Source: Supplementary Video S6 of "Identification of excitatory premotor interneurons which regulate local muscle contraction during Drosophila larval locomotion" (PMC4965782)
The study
The authors study two segmentally repeated interneuron types in the Drosophila larval ventral nerve cord, CLI1 and CLI2, and test what they do in locomotion, using calcium imaging, anatomy and light-driven activation with the channelrhodopsin CsChrimson.

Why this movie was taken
It is the no-Gal4 control (w crossed to UAS-CsChrimson, so no driver for CsChrimson in the CLIs) for the local activation experiment. A dissected third-instar larva, body wall kept, is filmed with a CCD camera on a confocal microscope; the image is greyscale, with no fluorescent marker to read. Anterior is to the left by the paper's figure convention. A 488 nm laser is applied to 2-3 neuromeres in the anterior or middle abdominal nerve cord while the larva is quiescent (not undergoing peristalsis); which region was lit here is not stated. The authors measured segment lengths A1-A5 before, during and after light. Single panel; frame interval and scale not given.

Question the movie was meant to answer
In a larva without the driver, does local light on the nerve cord change the length of body-wall segments, and if so when and where?

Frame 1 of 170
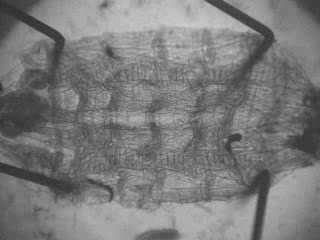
The body wall of this opened third-instar larva is a chain of repeated segments, each moved by its own muscles: longitudinal fibres run from one segment border to the next, and short transverse fibres form the ladder-like rows along both flanks. Motor neurons in the matching neuromeres of the ventral nerve cord drive these muscles through segmental nerves, so a neuromere's output can be read as shortening of its segment. In crawling larvae, waves of motor activity pass from neuromere to neuromere, and interneurons such as CLI1 and CLI2 are studied as possible drivers of that sequence.

Here UAS-CsChrimson has no Gal4 to switch it on, so the CLIs should lack the channel. The light therefore tests everything else: heating, native light sensitivity (larvae do sense blue light), leaky expression, or spontaneous movement that happens to coincide.

At this moment the pinned body wall lies extended, with segment borders spaced along the trunk and no segment obviously bunched against its neighbours. That fits a relaxed, quiescent preparation, though one frame cannot prove stillness. The dense mass at the anterior end probably includes the brain and part of the cord. No illuminated spot is evident on it, so this frame probably serves as the pre-light baseline.

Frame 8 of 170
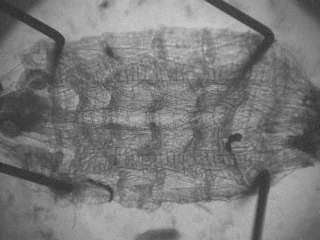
The segmental muscles stay relaxed across this interval. The borders between abdominal segments keep their spacing, the longitudinal fibres stay drawn out between them, and no segment shortens in turn from the tail or the head, so no peristaltic wave is passing. This strengthens the earlier reading of a quiescent preparation. Motor neurons are probably firing too little, or too unevenly, to shorten a whole segment, although the nerve cord could still be active below that threshold.

The dense anterior mass that includes the brain is equally still. In a dissected larva it is only loosely held by nerves and head tissue, so working head muscles would be expected to tug on it; its steady position suggests that they are quiet too. The softening of its outline is no more than encoding noise. No lit spot is evident on the cord, so this stillness probably still belongs to the baseline and does not yet test the light.

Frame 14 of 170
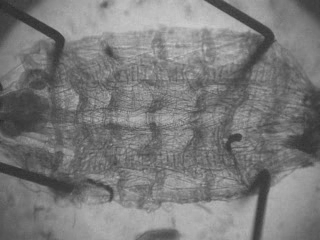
The abdominal muscles still hold their resting length. The borders between the middle segments keep their spacing, and the longitudinal fibres between them neither thicken nor bunch, so no contraction is travelling along the body wall. The quiescent state still looks like a usable baseline, and the circuit that generates peristalsis is probably not recruiting whole neuromeres of motor neurons, although weaker firing would be invisible here.

The stillness extends to both ends of the preparation. The brain keeps its position relative to the neighbouring segment borders, so the head muscles are probably not pulling on it, and the tail tissue does not move forward, so no wave is being prepared there. With no lit spot evident on the cord, the light response remains untested.

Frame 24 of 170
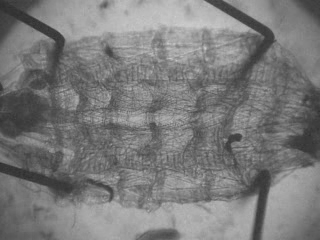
The segmental muscles keep their resting length, so the preparation is still quiescent. Borders from the anterior to the posterior abdomen hold their spacing, and the longitudinal fibres stay straight. Pinning does not explain this stillness by itself: the pins fix the ends of the body wall, but a segment in the middle could still shorten by stretching its relaxed neighbours, and none does. The motor circuits are therefore probably sending no strong, coordinated burst to any one segment.

The brain and the grey midline strip behind it, probably the ventral nerve cord, also hold their position. Nothing is tugging on this loosely tethered tissue, which suggests that the head muscles rest along with the abdominal ones. No lit spot can be made out on the cord, so this still reads as baseline and says nothing yet about the light.

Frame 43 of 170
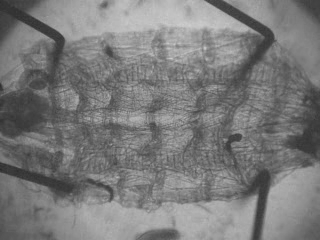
The segmental muscles still produce no shortening strong enough to move a border. The abdominal borders end where they began, and none advances and returns in between, so neither a peristaltic wave nor a local contraction passed. Tonic firing or brief bursts in a few motor neurons could still be going on unseen.

The brain and the small rounded tissue by the anterior flank also stay in place, so there is no sign that head muscles or saline flow are pulling on them. The grey strip trailing from the brain is probably nerve cord with segmental nerves running back from it, although the two are hard to separate in unlabelled tissue.

The cord's brightness does not change during this interval, so nothing suggests that the laser has come on. That fits a continuing baseline, with one caution: a filter in front of the camera could hide 488 nm light.

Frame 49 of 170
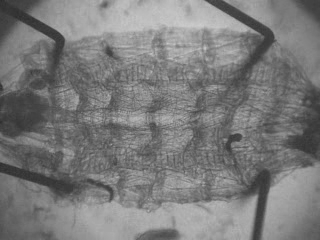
The light probably reaches the nerve cord in the last frame of this interval. A compact bright spot with a faint halo appears between frames 48 and 49 on the midline of the grey strip just behind the brain, about a third brighter than the same tissue one frame earlier, while the tissue around it does not move. A sudden, round, stationary gain on the cord is what a 488 nm beam aimed at a few neuromeres should look like, with scatter giving the halo. It also supports reading the strip as nerve cord, with the beam toward its anterior end, although single neuromeres cannot be told apart here.

The segmental muscles remain at rest: the abdominal borders keep their spacing and the longitudinal fibres do not thicken. Too little time has passed to call them unresponsive. The baseline before this frame was quiescent, so any segment shortening that follows can be judged against it. Without Gal4, the CLIs should have little or no CsChrimson to depolarise them.

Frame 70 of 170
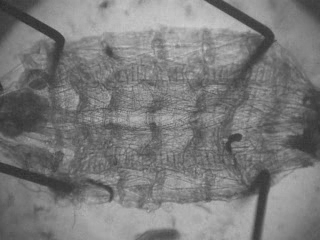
The light stays on the nerve cord throughout this interval, and the segmental muscles do not answer it. The bright spot keeps its place on the strip behind the brain, dimming only slightly, so it is the laser and not a passing change in tissue texture. The abdominal borders meanwhile hold their spacing to within about half a percent of a segment's length, with no brief advance and return, so no illuminated or neighbouring neuromere has recruited enough motor neurons to shorten its segment.

The brain does not move either. The only motion is a very slow sideways shift of body wall on one flank in the anterior abdomen, well under one percent of a segment's length. It seems to begin before the light and does not shorten a segment, so it is probably slow settling or a small change in muscle tone.

This is therefore a true negative response so far: twenty frames of light on a cord without the driver evoke no visible contraction, as expected if the CLIs lack CsChrimson and the beam's heat and blue light are too weak to act alone.

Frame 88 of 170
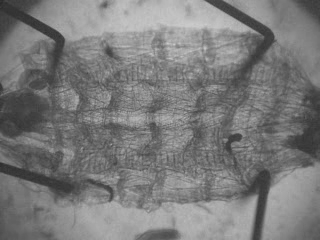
The segmental muscles remain at resting length under continued light. The spot is still on the cord behind the brain, yet no segment is shortened locally or in sequence: the borders between the middle abdominal segments stay level with one another on the two sides of the midline, and the tail tissue does not pull forward. The light is therefore neither contracting the segments served by the lit neuromeres nor starting a wave from either end.

The small sideways shift of body wall on one anterior flank stops growing and begins to reverse while the light stays on. Sustained excitation by the beam should have held or increased it, so the reversal favours slow settling or spontaneous tone over a light response.

Heat from the beam would accumulate with time, so the continued stillness also weakens heating as a hidden stimulus. Subthreshold motor firing would still escape this reading.

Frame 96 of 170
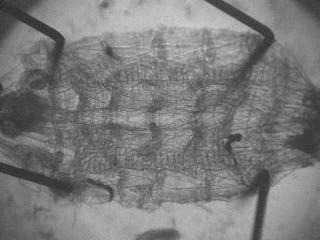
The segmental muscles remain at resting length with the light still on the cord: the abdominal borders hold their spacing, the longitudinal fibres do not bunch, and nothing advances from head or tail. The brain and the small rounded tissue at the anterior flank stay in place too. No neuromere has therefore produced a visible motor burst, although the beam has now been on for nearly fifty frames. The slight shift of body wall on one anterior flank has almost returned to its starting place.

The long quiet raises a point that the earlier notes left open. No body-wall segment has yet contracted in this movie, so the frames do not show that this cord and its nerves can still drive the muscles. Dissected larvae commonly pause between bouts of peristalsis, so a healthy resting circuit is the likelier explanation, but damaged nerves or a failing preparation would look the same. A spontaneous wave would show that the motor pathway works and make the lack of response to light more convincing.

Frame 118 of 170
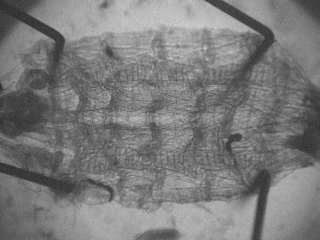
The segmental muscles did not visibly change state, and the light is still on the nerve cord at the end of this interval. The abdominal borders keep their spacing, the longitudinal fibres stay drawn out, and no contraction enters from the tail or the head. The brain also keeps its position.

The long illumination bears on slower effects. Laser heating, or leaky CsChrimson in scattered neurons, might raise motor tone gradually rather than trigger a burst, and one segment would then creep shorter while its neighbours stretched. After seventy frames of light the borders show no such creep larger than about half a percent of a segment's length, so muscle tone is probably steady. This is the behaviour of an unresponsive control. The remaining weakness is that no spontaneous wave has yet shown that the motor pathway is intact.

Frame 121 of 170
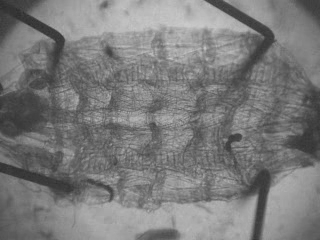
The light leaves the nerve cord in this interval. The bright spot behind the brain disappears between frames 119 and 120, and the strip darkens back to the brightness it had before illumination. No tissue shifts at that site, so this is the laser going off and not a movement of the cord. The exposure lasted from frame 49 to frame 119, with a quiet stretch before it.

The segmental muscles show no off-response in these first frames. The abdominal borders stay in register and the longitudinal fibres do not thicken, so no neuromere has shortened its segment as the light ends, and none had been held short that could now relax. Some neurons fire a rebound burst on release from stimulation; none is visible here, as expected if the CLIs carry no channel to be switched off, although only a frame or two of darkness has been seen.

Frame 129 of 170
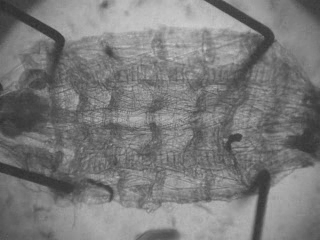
With the light off, the segmental muscles stay at resting length. The middle abdominal borders hold, the tail tissue is not drawn forward, and no neuromere shortens its segment, so neither a rebound contraction nor a forward wave has followed the end of illumination. The brain also keeps its place.

The most posterior segments are informative because forward waves start there, and a first small motion appears in them as the interval ends. At frame 129 the body wall beside the tail on one flank shifts very slightly toward the tail, by under one percent of a segment's length, while the pins and the rest of the abdomen stay put. A few muscle fibres may be starting to twitch, but the shift is too small and local to count as a segment contraction. It comes about nine frames after light-off and far from the lit part of the cord, so nothing ties it to the light.

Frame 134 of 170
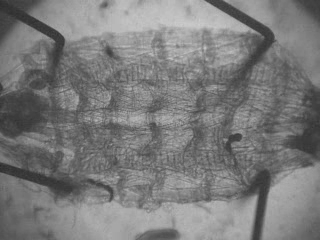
A small local twitch, probably of a few muscle fibres, occurs in the body wall beside the tail on one flank. The tissue moves abruptly toward the tail by frame 131, then holds there to frame 134. The shift is only about one percent of a segment's length, and the middle abdominal borders do not follow, so no whole segment shortens and no wave has started. A fragment of attached gut or trachea relaxing could give the same small jerk.

The brain and the small rounded tissue at the anterior flank stay still.

Conduction between segments is greatly slowed in semi-intact larvae (PMC4637366), so a peristaltic wave displacing borders one after another would be hard to miss unless the frames are widely spaced in time. The cord is therefore probably still in a pause between bouts, now some fourteen frames after the light, and a tiny one-sided motion is no proof that the full motor pathway works.

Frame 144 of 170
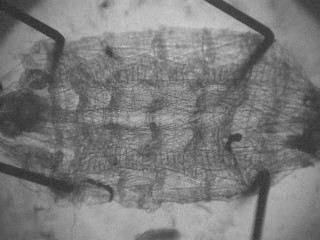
The posterior flank relaxes part of the way back after its twitch, losing about half of its small displacement over roughly ten frames. A quick shift followed by a slower return suits a brief muscle twitch, although a passive slip of tissue settling back is possible. Elsewhere the segmental muscles remain at resting length: the anterior and middle abdominal borders hold, the longitudinal fibres do not bunch, and no wave runs forward from the tail. The brain stays in place.

The quiet also bears on native light sensitivity. Class IV sensory neurons tiling the larval body wall respond to blue light and can drive backward crawling (PMC7605633). A beam confined to a few neuromeres would strike few of their endings directly, although scattered light could reach more. No avoidance-like wave occurred while the light was on, and none has followed in the twenty-odd frames since it went off, so any such stimulation was too weak to engage the locomotor circuit here.

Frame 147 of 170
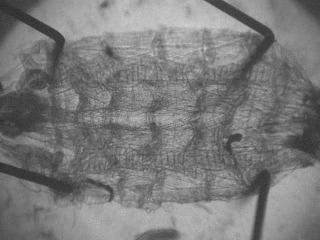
The segmental muscles do not produce a contraction. The posterior abdominal borders hold their spacing against the tail tissue, and the middle segments keep their length, so no neuromere has recruited enough motor neurons to shorten its segment and no wave is starting at the tail.

A slight, real motion is under way in the anterior abdomen on one flank: the body wall there is edging toward the midline and the tail, so far by less than one percent of a segment's length, while the matching wall on the other side moves less. This may be a few fibres gaining tone, or the stretched tissue creeping between its pins. It builds more than twenty frames after light-off, too late and too slowly to look like a response to the light or a rebound from it.

The brain shows more texture in the last frame, but muscle far from it sharpens together with it. A change shared across the preparation comes from video encoding and says nothing about the nervous tissue.

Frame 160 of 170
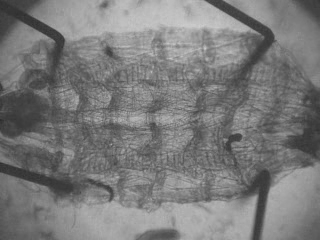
The body wall on one anterior flank continues its slow creep toward the midline and the tail, reaching about one percent of a segment's length, while the pins and the brain stay put. The segment border at this site moves backward only slightly and its partner on the other side moves less. No segment shortens visibly, no longitudinal fibres bunch, and no wave follows, so this is probably a slow change of tone in a few fibres or passive creep of stretched tissue. Weak one-sided motor firing would look the same.

Some neural circuits fire a rebound burst when stimulation stops, which here could shorten a segment after light-off. The light ended about forty frames before the close of this interval, and no such contraction has appeared. A rebound should also come promptly, whereas this creep began some twenty frames after light-off. That fits CLIs without a driver for CsChrimson being neither excited by the light nor released from it, though without a spontaneous wave the motor pathway is still only assumed to work.

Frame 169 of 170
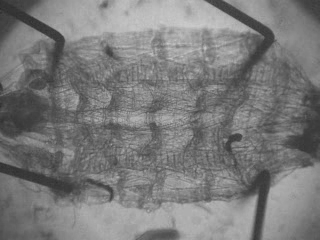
The segmental muscles end the movie at essentially the resting length they had at the start: the abdominal borders keep their spacing to within about one percent, the longitudinal fibres stay drawn out, and no wave enters from the tail or the head. The slow creep on one anterior flank rises a little further and slows, still confined to that side, and the brain and the small rounded tissue at the anterior flank have not moved.

For the movie's question, no segment visibly shortened before, during or after the light, which lay on the cord just behind the brain from frame 49 to frame 119. Heating, native light sensitivity and any leaky CsChrimson were together too weak to recruit a visible motor burst. Contractions in larvae with the driver can then be credited to the CLIs more safely. The limits that remain are that this is a single animal, that firing too weak to move a border would be missed, and that without a spontaneous wave the motor pathway's integrity is assumed.

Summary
Each body-wall segment of the larva is shortened by its own longitudinal muscles. Motor neurons in the matching neuromere of the nerve cord drive these muscles, and interneurons such as the CLIs influence when those motor neurons fire. Crawling would appear as segment borders moving one after another. From frame 1 to frame 169 (real time is not given) this never happens: the abdominal borders keep their spacing, the longitudinal fibres stay drawn out, and the tail is not pulled forward. The circuit was probably pausing between bouts, with motor firing absent or too weak to move a border.

The light can be read directly. A compact bright spot appears on the nerve cord just behind the brain at frame 49, stays in place through frame 119 and is gone from frame 120. The brain, the cord and the small rounded tissue at the anterior flank hold still throughout. Only two small local motions of the body wall stand out after the light: a quick shift beside the tail on one flank at frames 129 to 131, partly relaxing by frame 144, and a slow creep on one anterior flank from about frame 140 to the end. Each is about one percent of a segment's length or less.

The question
No. In this larva without the driver, light on the cord did not visibly change the length of any segment. The movie divides into before (frames 1 to 48), during (49 to 119) and after (120 onward). Tracked abdominal segments kept their length to within about half a percent between the dark baseline and the light, and to within about one percent afterwards. The paper's matching movie of CLIs-Gal4 larvae shows what a response looks like: borders begin a large shift within a few frames of light onset and move by roughly a third of a segment in about ten frames, although that preparation was already drifting slowly before the light. The stillness here therefore argues that heating, native light sensitivity and leaky CsChrimson are not enough to contract the muscles. Limits remain: this is one animal, weak firing would be missed, the exact neuromeres under the spot cannot be named, and no spontaneous wave proves that the motor pathway worked.

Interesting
First, no peristaltic wave appeared before, during or after the light. This could be a long normal pause, or weak output from a damaged preparation. I favour the pause, with moderate confidence. Longer filming, or stimulating a segmental nerve to confirm that its muscles contract, would separate the two.

Second, the wall beside the tail jerked slightly about nine frames after light-off and then partly relaxed (frames 129 to 144). The time course suits a twitch of a few muscle fibres, which would mean some motor output survives, but a slip of attached gut or trachea is also possible, so confidence is low. Muscle calcium imaging or a nerve recording there, repeated with and without light, would tell.

Third, one anterior flank crept toward the midline and tail from about frame 140, and a weaker shift at the same place rose around frames 45 to 80 and reversed while the light stayed on. Since it does not follow the light's timing, it is probably fluctuating muscle tone or creep of stretched tissue, with low confidence. Silencing the motor neurons, or removing extracellular calcium, should abolish tone but leave passive creep.

